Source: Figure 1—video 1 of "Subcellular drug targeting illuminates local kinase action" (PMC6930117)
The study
The authors build genetically encoded platforms that hold kinase inhibitor drugs at chosen places in the cell, to study what the mitotic kinases Plk1 and Aurora A do locally. As a starting point they examine Gravin (AKAP12), an anchoring protein that forms a complex with both kinases.

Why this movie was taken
It is part of the first experiment, comparing mitosis in mouse embryonic fibroblasts (MEFs) with and without Gravin. No inhibitor is applied. Two panels are stacked: one wildtype cell (top) and one Gravin knockout cell (bottom), each chosen as an average example. Cells transiently express GFP-tagged histone H2B, which marks the DNA and is shown in grey on black. Before filming, the cultures were held in thymidine for 24 h and then released. Imaging used a 10X objective, with one frame every 5 min; the printed clock runs from 0 to 75 min. The file repeats each time point over several frames (about 16 distinct images). Scale bar 5 µm.

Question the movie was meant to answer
How does mitosis, including its timing from nuclear envelope breakdown to anaphase onset, compare between cells with and without Gravin?

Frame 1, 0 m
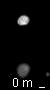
Two mouse fibroblasts, one wildtype (top) and one lacking Gravin (bottom), are about to be compared as they divide, with H2B-GFP in their nucleosomes reporting where the DNA is and how tightly it is packed. In a normal mitosis, Cdk1 drives chromosome condensation and nuclear envelope breakdown. Aurora A and Plk1 mature the centrosomes and help build the spindle, and Plk1 also supports kinetochore attachment. The checkpoint then holds off anaphase until every chromosome is attached. Gravin scaffolds both kinases: in fixed Gravin-null fibroblasts, spindle poles carried about threefold less Aurora A and nearly twofold less Plk1, with few astral microtubules (PMC4612572). Its loss could therefore slow or disturb alignment, although total kinase levels were unchanged when Gravin was depleted in human cells (PMC4612572).

Both cells still hold their chromatin in a single rounded, smooth-edged nucleus, with no plate or separated masses, so they are in late G2 or early prophase. The envelope itself is unlabelled, and its integrity is inferred from that outline. The wildtype chromatin is mottled, which may be early condensation or simply mouse heterochromatin clusters; the knockout's is more even. The knockout's dimmer signal probably reflects lower transient expression or looser chromatin and focus, and says little about Gravin. The small H2B-positive body beside it could be a neighbour's chromatin or a fragment; its origin is unclear.

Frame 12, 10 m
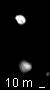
Both cells are now packing their chromatin for division, and the wildtype is probably at or near nuclear envelope breakdown. Its H2B-labelled area shrinks steadily, from about 57 to 50 to 45 µm² over the two steps, while its chromatin brightens throughout, most strongly between 5 and 10 min, and the round outline becomes angular with one flattened side. That fits Cdk1-activated condensin compacting the chromosomes while the lamina stops holding them in a smooth sphere. Spindle microtubules may already be pulling on them, but neither envelope nor spindle is labelled. Cell rounding could add to the brightening by thickening the chromatin along the light path.

The knockout also seems to condense: its chromatin roughly doubles in brightness and concentrates toward one side, but it stays blurred, without the crisp edge the wildtype now has. Its nucleus is probably out of focus, so its true size, its degree of condensation and any envelope breakdown are hard to read. The small neighbouring body barely changes, so a global exposure shift is unlikely. Entry into mitosis therefore seems to proceed without Gravin. Neither cell has a clear metaphase plate, so alignment remains untested.

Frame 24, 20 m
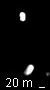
Both cells now gather their chromosomes into a compact plate-like bar, which suggests bipolar spindles have formed and alignment is well advanced. The wildtype gets there in steps: its H2B-labelled chromatin is an irregular, elongated mass at 15 min, past envelope breakdown, and a shorter, straighter bar at 20 min. The bar's long axis has swung by about 60°, probably because the spindle rotated, although chromosome rearrangement could also shift it.

The knockout's chromatin at 15 min is no smaller than at 10 min, still broad and blurred, so its envelope may have broken down anywhere from about 10 to 20 min, perhaps later than the wildtype's. Within the next 5 min it becomes a narrow, very bright, crisp bar. Kinetochore motors and microtubules probably drew the chromosomes together, but the chromatin also came into focus in this step, and a plate tipping from face-on to edge-on could further exaggerate the speed. The dim shoulder along one side may be unaligned chromosomes, plate tilt or blur. Gravin is therefore not essential for gathering chromosomes, though attachment quality is not visible. Neither cell has separated its chromatids, so the interval to anaphase is still running.

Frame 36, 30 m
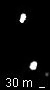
Both cells are still holding their sister chromatids together, so anaphase has not visibly begun about 20 min after the wildtype's probable envelope breakdown. The wildtype keeps its chromosomes in a narrow plate, which tilts slightly, looks waisted at 25 min and has small bumps along its edges by 30 min. Those bumps are probably chromosome arms or chromosomes shifting on the spindle. The spindle checkpoint may still be sensing incomplete attachment, or APC/C may already be degrading securin and cyclin B; H2B cannot tell these apart.

The knockout's bar becomes a wedge, then a shorter, broader block, while the dim shoulder disappears. Its chromatin also moves about 5 µm while the neighbouring body barely shifts, so the spindle or whole cell probably moved. A plate turning partly face-on would explain the broadening, but looser alignment or the first hidden chromatid separation could too. The broad shape alone therefore does not show a Gravin-dependent defect.

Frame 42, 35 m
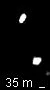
Both cells remain in metaphase, with no visible separation of sister chromatids about 25 min after the wildtype's probable envelope breakdown. The wildtype's H2B-labelled plate stays narrow and in place, tilting a little further, and its edge bumps smooth out. Its chromosomes are therefore probably well aligned, with cohesin still joining the sisters, but H2B cannot show whether the checkpoint is already satisfied.

The knockout's chromosomes stay in one broad mass, which becomes more four-sided, with a faint corner projection that could be a chromosome arm or blur. The mass travels another 4–5 µm, while the neighbouring body moves only about 1 µm. Such a shift probably reflects the rounded, weakly attached cell moving, perhaps with spindle repositioning. Hidden anaphase now looks less likely, since chromatids usually part clearly within 5 min, unless they are separating along the viewing axis. A tilted plate or looser alignment remains possible, so no Gravin-dependent delay can yet be read.

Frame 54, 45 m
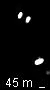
The wildtype cell has entered anaphase, while the knockout still holds its chromatids together. Between 35 and 40 min the wildtype's plate splits into two parallel masses about 4 µm apart, and by 45 min they are about 7 µm apart. This implies that APC/C triggered securin and cyclin B destruction, freeing separase to cut cohesin. Shortening kinetochore fibres and spindle elongation probably both drive the separation, and no lagging chromatin is visible. If the envelope opened near 10 min, breakdown to anaphase took roughly 25–30 min; the unlabelled envelope and 5-min sampling allow about 20–35 min.

The knockout's broad mass narrows into an oval plate without splitting, which weakens the idea of hidden anaphase and supports plate tilt or continuing alignment. A faint H2B-positive spot lies beside the plate at 40 min and merges into a small nub on it by 45 min. It could be a late-aligning chromosome, and one unattached kinetochore can sustain the checkpoint. A protruding arm or debris is also possible. The knockout is now later into anaphase, but a single pair cannot attribute that to Gravin loss.

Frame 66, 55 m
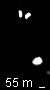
The wildtype has probably reached late anaphase or telophase, while the knockout still shows no separated chromatids about 40–45 min after its chromatin condensed. The wildtype's daughter masses have stopped moving apart, and their spacing slips from about 7 to 6.5 µm as they pivot out of parallel and one bends. Spindle disassembly and furrow ingression would free them to turn this way, though neither is labelled and tilt could shorten the spacing. Both stay bright and compact, so decondensation is not yet evident.

The knockout's nub disappears by 50 min, leaving a narrow bar that fits a late chromosome or stray arm joining the plate. By 55 min the chromatin broadens into a rounded wedge, roughly 8 by 6 µm. The plate may have tipped toward face-on, alignment may have loosened, or chromatids may just be starting to part obliquely. Tipping is plausible, since spindles lie abnormally in fixed Gravin-null fibroblasts (PMC4612572), but it can also be normal: one undrugged control U2OS cell in this study turns its bar into a round disc in a single 5-min step. The knockout is now at least 15 min behind the wildtype's anaphase onset. That is consistent with a checkpoint-prolonged metaphase, but this pair cannot establish the cause.

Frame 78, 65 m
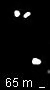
The wildtype daughters are moving apart again while the knockout still has not visibly separated its chromatids, putting it at least 25 min behind. The wildtype chromatin masses go from about 6.5 to 8 µm apart, so the earlier stall was temporary or a product of tilt. At this stage, daughter cells respreading after cytokinesis could carry the chromatin outward, though the cell edges are unlabelled. One mass broadens from about 3 to 5 µm and rounds up, while its sister stays a narrow rod whose indentation smooths out. The broader one may be starting to form a nucleus, but sisters usually decondense together, so a disc turning face-on is at least as likely.

The knockout's mass becomes two-lobed along one edge at 60 min, then closes into a lopsided oval about 7.5 by 5.5 µm. Anaphase beginning at 55 min is therefore unlikely. Shifting chromosomes or a rocking plate fit better, with the checkpoint probably still holding cohesin intact.

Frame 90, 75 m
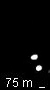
The knockout has finally entered anaphase, so its chromosomes can separate without Gravin, but much later. At 65 min its chromatin is a broad plate. By 70 min it is an unbroken bar about 9 µm long, stretched across that plate's axis, and by 75 min two compact masses lie nearly 10 µm apart along nearly the same line. Cohesin cleavage therefore probably began between 65 and 70 min, with the sisters still unresolved at 70, although plate rotation could have contributed.

This puts anaphase about 30 min behind the wildtype's on the clock. Because the knockout's envelope breakdown is only placed between about 10 and 20 min, its own interval is roughly 45–60 min, against about 25–30 in the wildtype. The chromatids then part at least as fast as the wildtype's, with no visible lagging chromatin, so the delay lies before anaphase. Slow attachment sustaining the checkpoint is a likely cause, but one pair cannot prove it.

The wildtype sisters become similar ovals at 70 min, so the earlier rounding of one was probably partly tilt. Each now covers about 20 µm², up from 15 µm² at 45 min, so both may be starting to decondense, though a focus change could also enlarge them. Their disappearance at 75 min probably reflects the end of that recording.

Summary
Mitosis depends on Cdk1 packing the chromosomes and opening the nuclear envelope, Aurora A and Plk1 helping to build the spindle and its attachments, and a checkpoint restraining APC/C until kinetochores are attached. APC/C activation then frees separase to cut cohesin. H2B-GFP reports only the chromatin, so these molecular steps are inferred.

Both cells begin with rounded nuclei at 0 min. The wildtype condenses steadily and probably loses its envelope near 10 min. The knockout brightens over the same time but stays blurred until it comes into focus as a bar at 20 min, so its breakdown is only placed between about 10 and 20 min. Both have gathered their chromosomes into a bar by 20 min. The wildtype keeps a narrow plate, separates its sisters between 35 and 40 min, and has two daughter masses about 7 µm apart by 45 min; these enlarge by about a third by 70 min, perhaps through early decondensation. The Gravin knockout keeps a single mass that repeatedly changes shape and shows a transient side spot at 40–45 min. Its chromatids probably begin separating between 65 and 70 min, and two masses nearly 10 µm apart are clear at 75 min. Neither anaphase shows visible lagging chromatin. The wildtype's absence at 75 min probably marks the end of its recording.

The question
The movie answers this partly. For this pair, the Gravin knockout takes longer from probable envelope breakdown to anaphase: roughly 45–60 min, against about 25–30 min (20–35 at the limits of sampling) in the wildtype. The firmer comparison is from the 20 min bars: anaphase follows 15–20 min later in the wildtype and 45–50 min later in the knockout. The 35–40 min frames bracket wildtype anaphase, 55 min shows the contrast best, and 65–75 min brackets knockout anaphase. Both cells condense, form a plate-like bar and divide their chromatin, so Gravin is not essential for those steps here. One cell per genotype, without rescue, cannot establish a typical delay, its cause or its link to Aurora A and Plk1. Earlier work points the same way: Gravin depletion lengthened mitosis from about 46 to 78 min, and normal Gravin, but not a mutant unable to bind Plk1, largely restored it (PMC4612572).

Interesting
1. The knockout's delay follows bar formation, since both cells have bars at 20 min. A few poor attachments, perhaps including the spot at 40–45 min, could sustain the checkpoint; slow APC/C activation could also explain it. Confidence is moderate for the timing, low for the cause. Imaging Mad2 and cyclin B, then inhibiting Mps1, would separate these.

2. The knockout's plate alternates between narrow and broad (20, 35, 45–50 and 55 min). Its spindle may be rocking or poorly oriented, as fixed Gravin-null fibroblasts have abnormally placed spindles and few astral microtubules (PMC4612572), or its chromosomes may be slipping from alignment. A single bar-to-disc turn also occurs in one undrugged control cell of this study, so tipping alone is not a defect. Confidence is high for the shape changes, low for the cause. Three-dimensional imaging of tubulin, centrosomes and kinetochores, with Gravin rescue, would test this.

3. The knockout's chromatin travels about 10 µm between 20 and 35 min, while the neighbouring H2B-positive body barely moves. Weakened adhesion or spindle displacement could explain this. Confidence is high for the movement, low for a Gravin effect. Membrane and adhesion markers in many cells of each genotype would distinguish them.

